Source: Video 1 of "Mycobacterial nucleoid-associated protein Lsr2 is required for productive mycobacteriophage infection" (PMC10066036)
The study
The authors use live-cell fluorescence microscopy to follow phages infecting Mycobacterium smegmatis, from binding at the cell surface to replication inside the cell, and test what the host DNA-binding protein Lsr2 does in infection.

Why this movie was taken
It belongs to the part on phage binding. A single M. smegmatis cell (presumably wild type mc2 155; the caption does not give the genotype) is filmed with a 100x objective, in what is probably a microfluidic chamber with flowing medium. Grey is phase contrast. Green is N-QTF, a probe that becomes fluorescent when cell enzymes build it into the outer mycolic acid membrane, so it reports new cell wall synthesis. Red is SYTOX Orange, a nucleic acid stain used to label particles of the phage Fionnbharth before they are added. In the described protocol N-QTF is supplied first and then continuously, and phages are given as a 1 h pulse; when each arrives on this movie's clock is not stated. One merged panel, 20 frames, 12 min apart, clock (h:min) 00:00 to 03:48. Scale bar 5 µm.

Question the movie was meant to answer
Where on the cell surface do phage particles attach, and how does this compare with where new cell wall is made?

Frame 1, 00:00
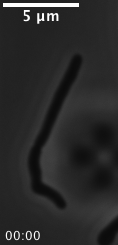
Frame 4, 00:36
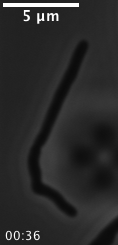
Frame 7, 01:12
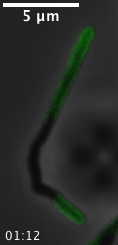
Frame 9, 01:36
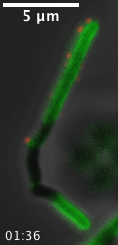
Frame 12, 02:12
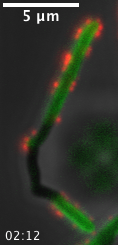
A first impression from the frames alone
A non-growing middle cell takes up almost no N-QTF, binds almost no phage and shows no late reporter-like signal. Seen: the segment between the bends does not lengthen even before probe or phage arrives. It stays nearly free of N-QTF, gains no clear phage spots on its flanks, and stays dark when diffuse SYTOX-channel signal fills the outer compartments (frames 18-20). Established: mycobacteria elongate at poles. Inference: septa probably lie at the bends, so this is a cell whose two poles are both enclosed by sisters and which has little or no freshly made surface. Position in an unseparated chain could then give a genetically identical cell a temporary physical refuge from phage, without a resistance mutation. The notes record the escape; the added idea is that growth was already absent beforehand and that enclosed poles may cause it. The segment could instead be dormant, damaged or dead.

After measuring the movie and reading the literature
Idle middle cell dodges phage, then regrows
In one row of joined mycobacteria, one barely growing middle cell caught no visible phages while its infected neighbours burst; it later resumed growing and divided, and one daughter then switched on the phage's reporter.

First the limits. This is one cell. The wider idea, that middle cells are sheltered, did not hold when counted: in Video 2 only 2 of 8 enclosed wild-type cells escaped, and one of those was growing; 6 of 8 were infected or died. None of 10 end cells escaped, but the difference is too small to conclude from. A z-stack, septum dye and blind scoring of many chains are missing.

What is seen is solid. The movie shows a short chain, not one bent cell: the segment between the bends has thin N-QTF bands at both ends, and late red in its sisters stops sharply there. Before probe or phage signal appeared, the outer tips advanced 1.71 and 1.35 µm in an hour while the bend-to-bend distance changed by 0.07 µm; in all it rose 0.26 µm, so growth was near zero rather than none. N-QTF was about 5% of that in the arms. No focus was found on it in 7 scored frames, against 7-13 on the upper bright arm. Small red values (up to 2.6) in the middle at frames 17-18 fade by frame 20.

The paper's own result explains much of this: Fionnbharth avoids old wall. The lower sister's old wall is equally dark and bare, yet that cell is infected, presumably through its growing end. The middle cell shows almost only old wall. That this caused its escape is inference from one focal plane.

Video 2 follows the same chain for 24 h. The sisters lyse at about 6 and 6.7 h. The middle cell stays intact, begins to extend its freed lower end at about 8.5-9 h, and divides at about 16 h. At about 21.2 h one daughter expresses the phage reporter. Dead cell and heritable resistance are therefore very unlikely; silent carriage of phage is not excluded.

Whether closed-in poles caused the arrest is untested. The 2-3 h delay after release fits an ordinary new-pole lag as well (abstract only). Two heavily bound inner cells stayed reporter-dark at frame 27 and still died, so a dark reporter is weak evidence.

The paper shows this chain in Fig. 2e as one cell, shows the survivor in Fig. 3c without comment, and plots two uninfected wild-type cells in Extended Data Fig. 5E. Its statement that all cells bound multiple phages and wild type lyses within 24 h does not fit this cell. Escape through few receptors is known in E. coli (PMC8509860, opened). What remains new is one enclosed mycobacterial cell followed from escape to regrowth: a new case of a known kind.

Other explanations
1. Dead or permanently damaged: <2%. For: no growth, no label. Against: regrows and divides in S2.

2. Chance miss: about 25% that luck mattered. For: total foci of about 13-19 over 16 µm predict 2-3 on 2.4 µm if binding were uniform; my Poisson estimate of zero is about 0.06-0.1. The second escapee also showed 0 foci despite a growing pole. Against: old wall elsewhere in this chain is equally bare.

3. Ordinary new-pole lag or lag after dense culture, instead of enclosure, as the reason for arrest: about 45%. For: a variable new-pole lag is published (PMC6978421, abstract only); cells came from OD about 1 culture; growth resumed only 2-3 h after release. Against: growth did restart from the end freed by lysis. Untested.

4. Genetic resistance: about 3%. Against: a daughter expresses the phage reporter. The other daughter's status is unknown.

5. Adsorbed but silent phage, later activated: about 7%. For: two heavily bound inner cells in S2 chain B were reporter-dark at frame 27 and still died. Against: 0 foci and more than 12 h of regrowth. Lysis of a neighbouring chain at about frames 75-90 could supply new phage (inference).

6. Display or focus artefact: about 2%. Against: sharp foci and septal bands lie close by in the same plane. Phage on the top or bottom face is not excluded.

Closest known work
PMC10066036 (source; opened). Same: phages prefer new wall and avoid old wall; 2 uninfected wild-type cells plotted. Differs: no chain position, growth state, regrowth or later infection of a survivor described.
PMC8509860 (opened), the nearest outside paper. Single E. coli survive T4/T2 through low receptor expression, some non-growing, without genetic resistance. Differs: other species, receptor-expression cause, refuge made by device channels. Left as new: one mycobacterial cell, closed in by sisters and almost without new wall, followed through escape, regrowth and infection of a daughter.
PMC13484751 (only the abstract and summary are available). D29 adsorbs at poles and septa; infection heterogeneous; 93-97% lysis. No enclosed survivors mentioned there.
PMC6978421 (abstract only). Variable lag before a new mycobacterial pole grows fast. No phage.
PMC10761892, PMC5014867 (abstracts only). Phages can infect dormant or stationary cells, so non-growth alone is not general protection.

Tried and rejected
Strictly zero growth: bend distance rises 0.26 µm.
Upper-bend phage cluster as binding to the middle cell: the adjacent green patch stays with the upper sister's ghost.
Chain A rows of the a check table: hand-drawn lines missed the cell; discarded, main-movie values used.
Peak counts at dim haze (B_lowdark, 4 foci at frame 11, 0 at frame 13): not trusted.
Enclosed cells generally spared: not supported, 6 of 8 infected or died. Against 0 of 10 end cells escaping, my Fisher estimate is about 0.18; counts by eye, not blind. One of the 10 (upper end of chain C) was reporter-positive but not seen to lyse by frame 66.
Reporter-dark as proof of escape: rejected, see chain B.
Non-growth needed for escape: not supported, the second escapee grew.

